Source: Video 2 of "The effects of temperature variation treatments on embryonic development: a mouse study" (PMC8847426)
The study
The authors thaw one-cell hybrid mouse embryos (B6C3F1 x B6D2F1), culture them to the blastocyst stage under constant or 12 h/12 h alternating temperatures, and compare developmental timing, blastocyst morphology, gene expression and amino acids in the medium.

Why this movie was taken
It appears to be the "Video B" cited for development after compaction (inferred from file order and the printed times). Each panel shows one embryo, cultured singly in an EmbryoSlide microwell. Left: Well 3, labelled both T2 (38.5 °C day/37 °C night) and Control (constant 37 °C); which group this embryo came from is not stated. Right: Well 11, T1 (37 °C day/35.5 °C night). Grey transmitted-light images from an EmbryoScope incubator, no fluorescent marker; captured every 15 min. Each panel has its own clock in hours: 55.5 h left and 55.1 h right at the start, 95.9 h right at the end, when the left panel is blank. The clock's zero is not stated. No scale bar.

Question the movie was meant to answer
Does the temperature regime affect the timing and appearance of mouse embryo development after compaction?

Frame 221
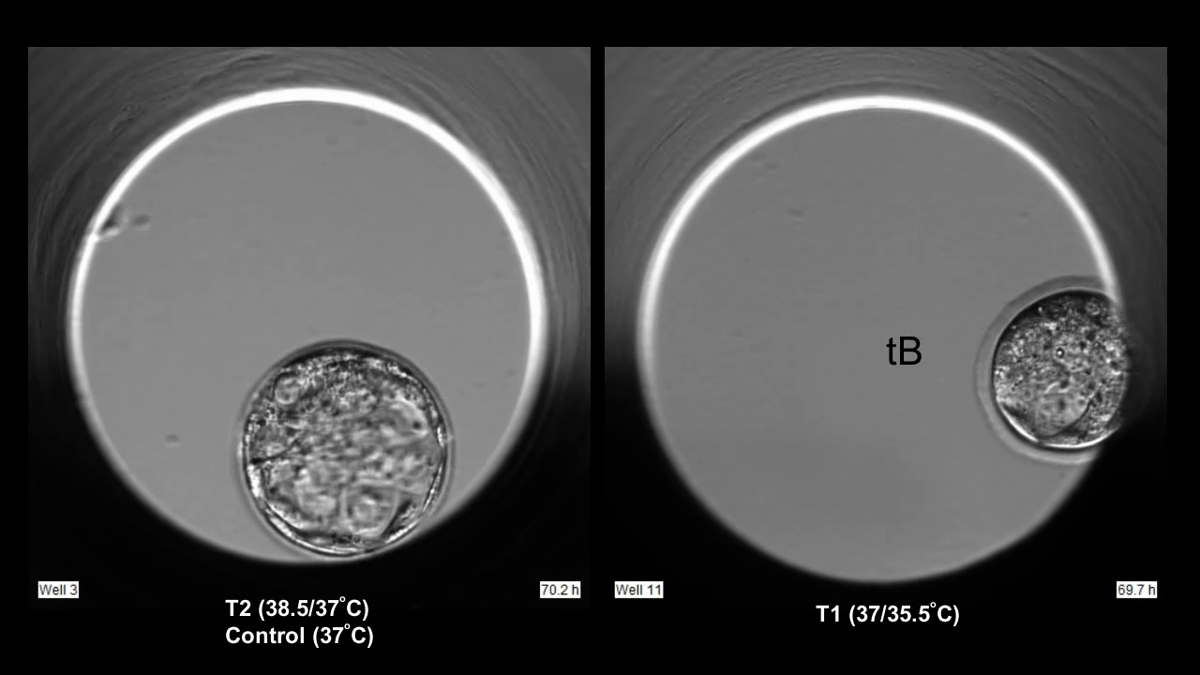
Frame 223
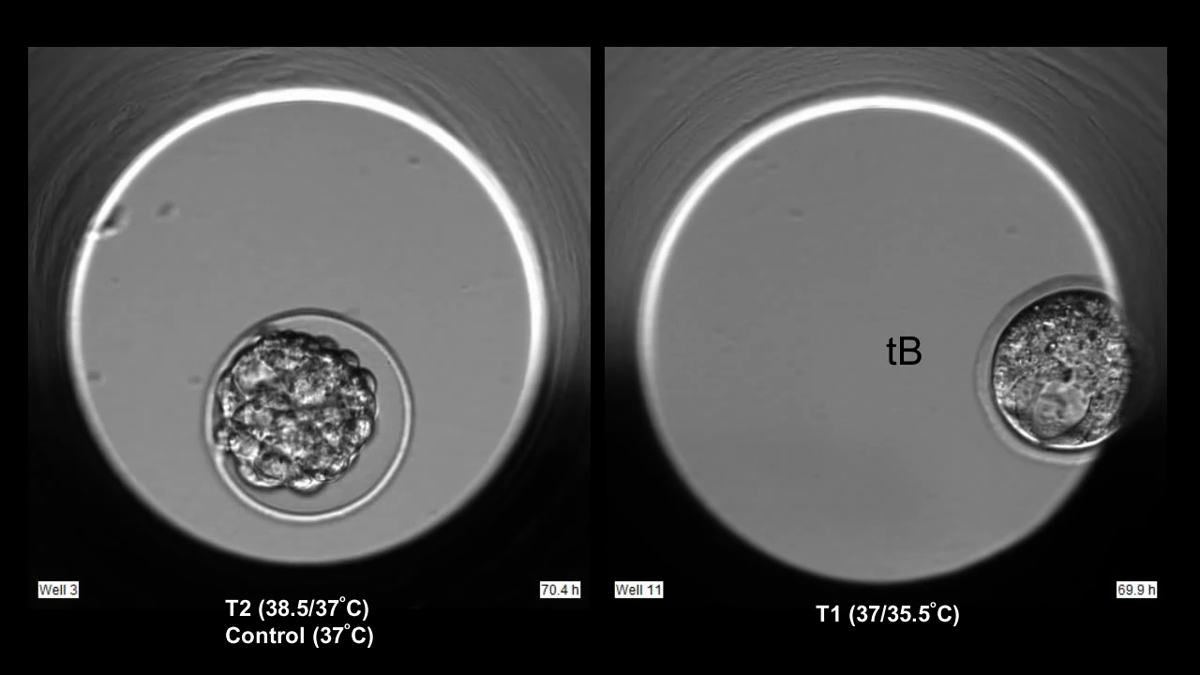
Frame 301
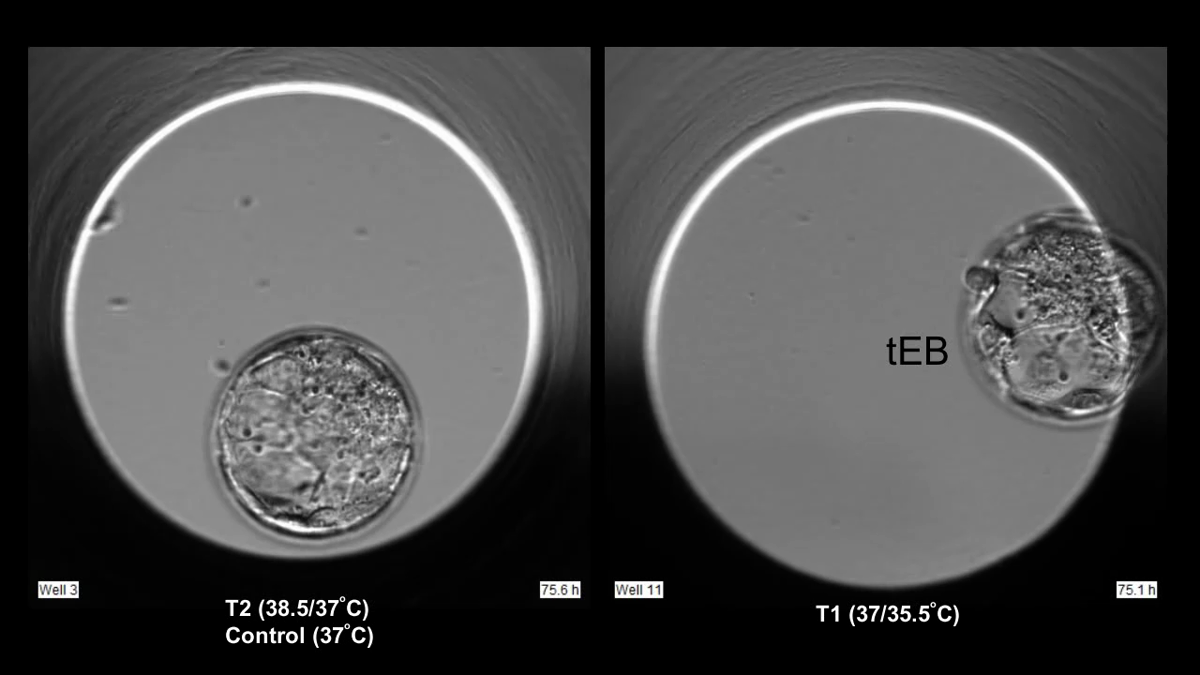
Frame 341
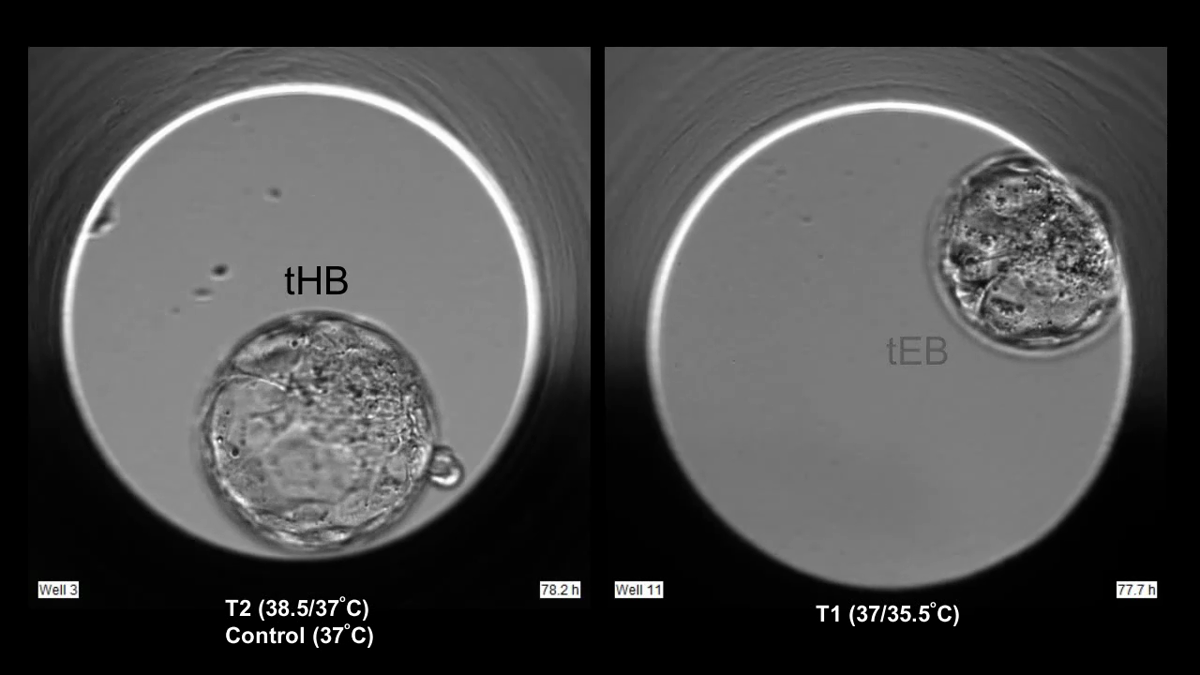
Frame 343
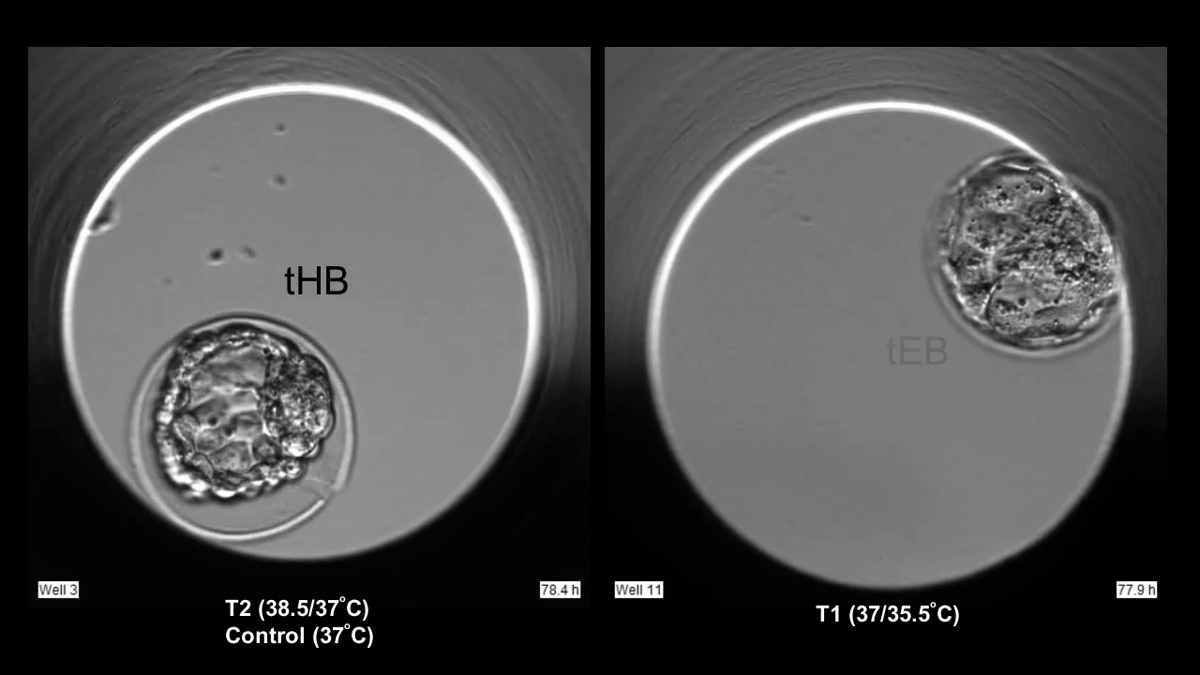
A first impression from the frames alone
Zona behaves like a ratchet: it keeps its stretch when the embryo inside collapses. At 70.4 and 78.4 h the embryo loses about a fifth of its diameter in one step, yet the zona remains a wide, round, thin shell, wider at the second collapse than at the first. It holds its shape even after a gap has opened. Inference: much of the stretch is lasting, so each refill resumes from an already thinned shell and repeated collapses need not undo progress toward hatching. Alternatives are very slow elastic recoil or trapped escaped fluid holding the intact shell open; the open gap makes trapping less likely at 78.4 h.

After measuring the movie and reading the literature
Embryo's stretched shell shrinks only partway after collapse
In both mouse embryos in this movie, each time the well-expanded embryo suddenly shrank (four times in all), its outer shell shrank back only partway and stayed wider than it was before stretching.

What cannot be tested comes first: no embryo was deflated under control and none left its shell unloaded for long, so whether the retained stretch is permanent, and whether it helps hatching, remain open.

The zona pellucida is the shell that a blastocyst stretches and thins as its cavity fills. The first reader saw the shell stay wide while the embryo inside shrank, and called it a ratchet. I measured its diameter through the movie. In 4 of 4 collapses after expansion, in 2 of 2 embryos, the shell stayed wider than at rest. In the same 4 of 4 it also shrank, which the first reader missed.

In Well 3 the shell grew from 187 to 234 px, was 223 px in the first collapsed image and settled at 214 px. It grew again to 249 px, dropped to 234 and settled at 227. Across edge thresholds and sectors, apart from one setting whose rest fit failed, 55-66% of the added diameter was still there at the end. In Well 11 it fell from about 232 to 218.5 px and later from 224 to 219 px, but its rest size is uncertain (177-192 px). The well rim is steady to about 1%, so zoom is excluded.

The best reading is viscoelastic recoil with a residual stretch. Trapped fluid is unlikely because the residual persists with a visibly broken ring, although that is one event. Slow recoil is harder to exclude: the full-circle fit is flat after the second collapse, but the upper-left sector still shrinks by about 1 px. Enzymatic change of the rest size cannot be separated.

The residual is larger after the larger stretch in Well 3, but does not grow in Well 11, where the second expansion was smaller. This fits a set fixed by the greatest stretch, on very few events. Well 3 re-stretched 1.8 times faster after its first collapse; stronger pumping explains this as well as a softer shell. About 20 px still had to be regained, so 'collapse undoes no progress' is not supported, and a passage in a human study associates severe repeated collapse with failure to hatch.

The parts of the source paper read, its whole supplement and Figs 1-5 do not address zona recoil. The nearest paper opened describes slow relaxation and inelastic weakening of the oocyte zona. What is left as new is a small measured example in natural blastocyst collapse; an older mouse contraction study that may already contain it was not readable.

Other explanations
1) Very slow elastic recoil cut short by refilling (about 20%). For: diameter still falls after collapse 1, and by about 1 px in the sector fit after collapse 2. Against: the fall is small beside a 40 px residual, and the full-circle fit is flat; but only about 2 h are watched and the refilling embryo touches part of the shell by frames 371-373.
2) Escaped fluid holding the shell open (about 3%). For: the shell is intact at collapse 1. Against: residual is similar with the ring open (1 event); the zona is permeable to water and small solutes (established knowledge).
3) Enzymatic remodelling raising the rest size without stretch: cannot be separated here; Video 1 shows only that there is no clear widening at cleavage stages (fit bias about 10 px).
4) Optical, focus or scale artefact: under 5% for the main effect (rim control, two edge measures, three thresholds); it does limit thickness and the slow tail.
5) Faster re-stretching from stronger trophectoderm pumping rather than a softer zona: equally likely.

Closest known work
Nearest, opened: PMC7979617 (passages read). Same: the zona relaxes on two timescales, and slow dissipation is attributed to inelastic weakening of the glycoprotein network. Differs: oocytes compressed or indented for 300 s. Left as new: the same kind of behaviour, as diameters over hours, in 4 natural collapses of 2 blastocysts.
Others opened, passages only: PMC6334947, human blastocyst contraction defined as the embryo surface leaving the inner zona surface, so a zona standing clear is routine; PMC11595650, zona area and thickness in expansion; PMC5383253, mouse collapse inside the zona as already recognised; PMC6993169, cites severe repeated collapse with failure to hatch even when the zona is broken, which speaks against collapse being harmless; PMC5911372, hatching patterns; PMC12043133, mouse collapse and sodium; PMC3088645, a model that treats the zona as a static elastic barrier. None of the passages read measured zona recoil.
Not opened: Niimura 2003 on mouse blastocyst contractions (only cited), which may contain it; a hatching-mechanics paper recalled from memory could not be obtained.

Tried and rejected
Bright-ridge tracking fails once the embryo touches the zona (coverage about 0.6). Well 11 fits before frame 245 are unstable because the embryo overlaps the well wall. Threshold 12 fails for the Well 3 rest size in one sector and for Well 11 after frame 340. The early Well 3 contraction is real in the embryo but too small in the zona to use. My earlier statement that residual accumulates from cycle to cycle is narrowed to Well 3; the earlier claim of a strictly flat plateau is narrowed to the full-circle fit. Single-frame fit outliers (331 right, 333 left) were ignored.

